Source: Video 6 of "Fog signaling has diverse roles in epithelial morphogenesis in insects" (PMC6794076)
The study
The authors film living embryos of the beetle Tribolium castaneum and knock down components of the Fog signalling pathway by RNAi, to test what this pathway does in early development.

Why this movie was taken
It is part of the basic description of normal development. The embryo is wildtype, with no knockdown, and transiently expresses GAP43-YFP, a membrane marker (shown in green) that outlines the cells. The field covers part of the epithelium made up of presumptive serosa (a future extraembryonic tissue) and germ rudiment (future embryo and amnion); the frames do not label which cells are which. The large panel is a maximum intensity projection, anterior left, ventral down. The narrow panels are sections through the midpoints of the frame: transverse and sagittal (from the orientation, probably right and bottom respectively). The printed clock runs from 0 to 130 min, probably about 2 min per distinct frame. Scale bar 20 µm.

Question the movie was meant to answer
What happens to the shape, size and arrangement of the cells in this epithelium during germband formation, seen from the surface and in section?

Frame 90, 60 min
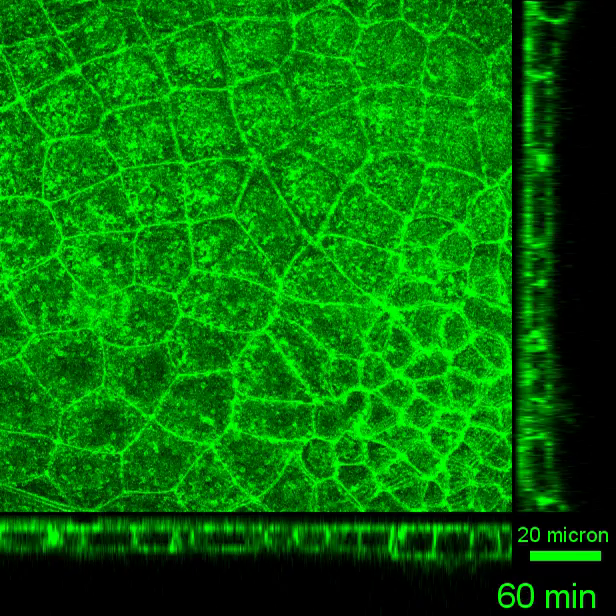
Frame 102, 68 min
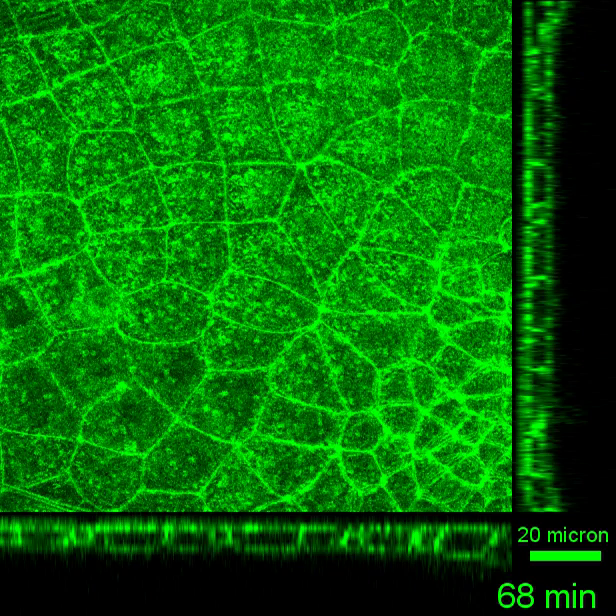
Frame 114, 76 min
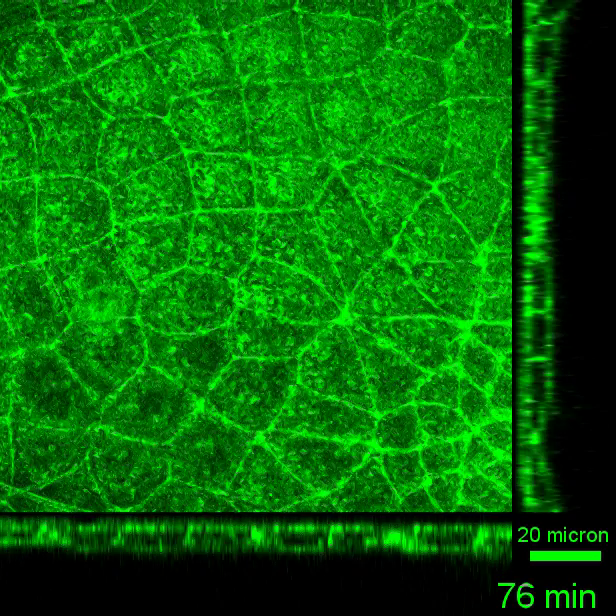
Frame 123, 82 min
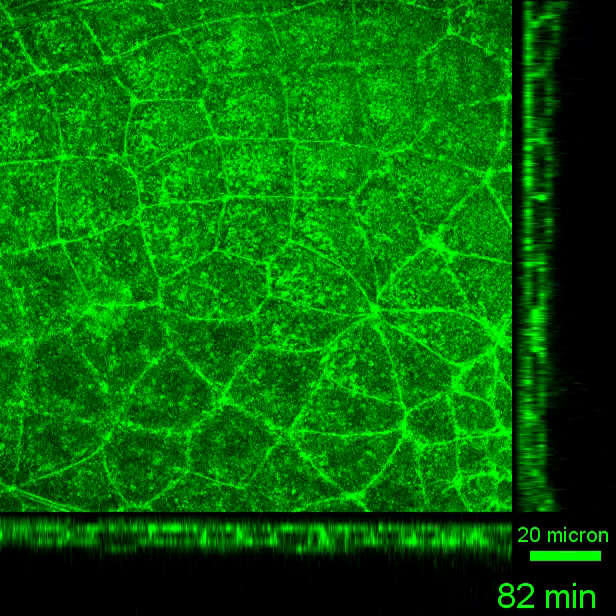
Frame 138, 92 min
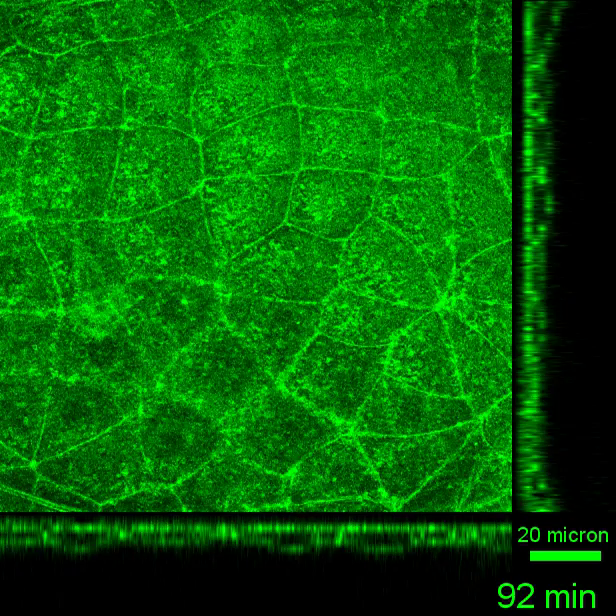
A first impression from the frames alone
A many-armed rosette of large cells stays locked for about half an hour while the sheet carries it tens of micrometres. Seen: short junctions shrink by 68 min and merge into one bright vertex by 76 min. Long, fairly straight borders radiate from it, and it persists to about 100 min without a clear new contact. Established: in other epithelia rosettes are intermediates of cell intercalation and often resolve. Inference: resolution here may be rate-limited, perhaps because tension pulls on all the radiating borders at once, so the vertex acts as a tissue-scale load-bearing node rather than a brief intermediate.

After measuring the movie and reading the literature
A slow, never fully closed cell rosette
In one spreading beetle embryo, one group of about seven cell borders gathers near a point and rides along with the sheet for over 20 minutes, but the borders were never traced to a single shared point and one border beside it lengthens before the group leaves the picture.

Three tests this finding needs could not be run: the rosette leaves the frame before its outcome, the file has only a maximum projection, and nothing in it measures force. What follows concerns 1 rosette in 1 embryo.

In the beetle embryo the serosa flattens and spreads over the egg while its cells change neighbours. The first reader saw many long borders meeting at one point ahead of the small-cell field and proposed that tension locks it for half an hour.

The rosette is real. At 56-62 min a chain of short borders runs between large cells. The junction sites span about 15 um, shrinking to 10 um at 68 min and 4.5 um at 82 min. The centre travels about 35 um with the sheet from 76 to 96 min and leaves the frame near 102 min. Real images come every 2 min, so repeated frames do not create the persistence.

'Locked' is too strong. The traced core never shrank below 4.5 um. Two upper arms meet on a stem present from the start. Repeating the tracing with shifted seeds and altered settings, the stem's median length rose from 4.1 um at 82 min to 10.4 um at 96 min, while two neighbouring forks showed no clear trend. The left arm closed in only at 86-92 min, when that stem was already long. So I found no moment when every arm met at one point.

Some measurements cut the other way. The stem fell to 0.8 um at 78 min, where the centre is a broad blob, and jumped at 80 and 84 min; one control fork failed at 94 min. Several core-spread values are high, at least two from misrouted traces. Because the stem already existed, its growth is not a demonstrated neighbour exchange, and stretching could contribute.

The load-bearing idea is untested. Straight bright borders fit tension but do not measure it.

The source paper reports serosal intercalation and names rosettes, shown in Video 12, where a five-cell rosette forms near 30 min and is exchanged by about 45-50 min. It suggests that local tension may trigger intercalation. Later work measured serosal tension by ablation. In Drosophila, multicellular vertices can persist 15-40 min, and a model attributes stalling to tension remodelling.

This is therefore one further example of a reported behaviour, with a duration known from flies. My best reading, at 0.7, is an ordinary serosal rosette, slow and incompletely merged. Z-stacks that follow rosettes to their end in several embryos would decide whether some reverse or stall.

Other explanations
1. Tension on all radiating borders stalls the rosette, which bears tissue-scale load. For: straight borders; dorsal serosal tension rises during spreading; a model in which tension remodelling stalls vertices. Against: no force evidence here, and the border arrangement keeps changing. Untested rather than refuted. Probability 0.12.
2. Projection artefact: borders at different depths overlap. For: projection only; the printed sections pass through the frame midpoints, not specifically this vertex. Against: borders converge smoothly and travel together. Probability 0.08 as the main cause.
3. Passive deformation of a fixed set of contacts as cells stretch, with no intercalation under way. For: the same stem is present throughout, and no exchange is completed. Against: the core spread shrinks about threefold while cells enlarge. Probability 0.07.
4. A tiny cell at the centre. For: a bright blob 4-5 um wide at 94-100 min. Against: no closed outline seen. Probability 0.03.

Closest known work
Nearest: PMC6794076 (source; passages, figures and movies opened). Same tissue, marker and genotype, rosettes reported in Video 12. Differs: no lifetimes; this rosette is not discussed. Left as new: one more rosette with a slow, incomplete merger.
PMC7645651 (opened): Tribolium serosa; neighbour exchange near the ventral window, dorsal serosa solid-like with rising tension measured by ablation. Differs: leading cells converging to a rosette was not observed at window closure.
PMC11500814 (opened): vertex model of tension remodelling; states that Drosophila vertices shared by four or more cells can persist 15-40 min and explains stalling. Same: persistence and a tension cause. Differs: theory, other tissue.
PMC4775222 (passages opened): Drosophila germband; control new edges grew about 0.3-0.5 um/min; with Cytochalasin D, 32 of 47 vertices persisted 10-40 min. The stem here grew by a comparable 0.45 um/min (82-96 min), but is not shown to be a new edge.

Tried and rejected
Automatic arm counting by angular peaks gave spurious arms and was dropped. The stem looked like a new contact until earlier frames showed it at 56 min. The left/lower-left edge was dropped as a sign of opening after the repeat measurement. Repeated frames do not cause the persistence. Lifetimes in Videos 9 and 13 could not be compared.

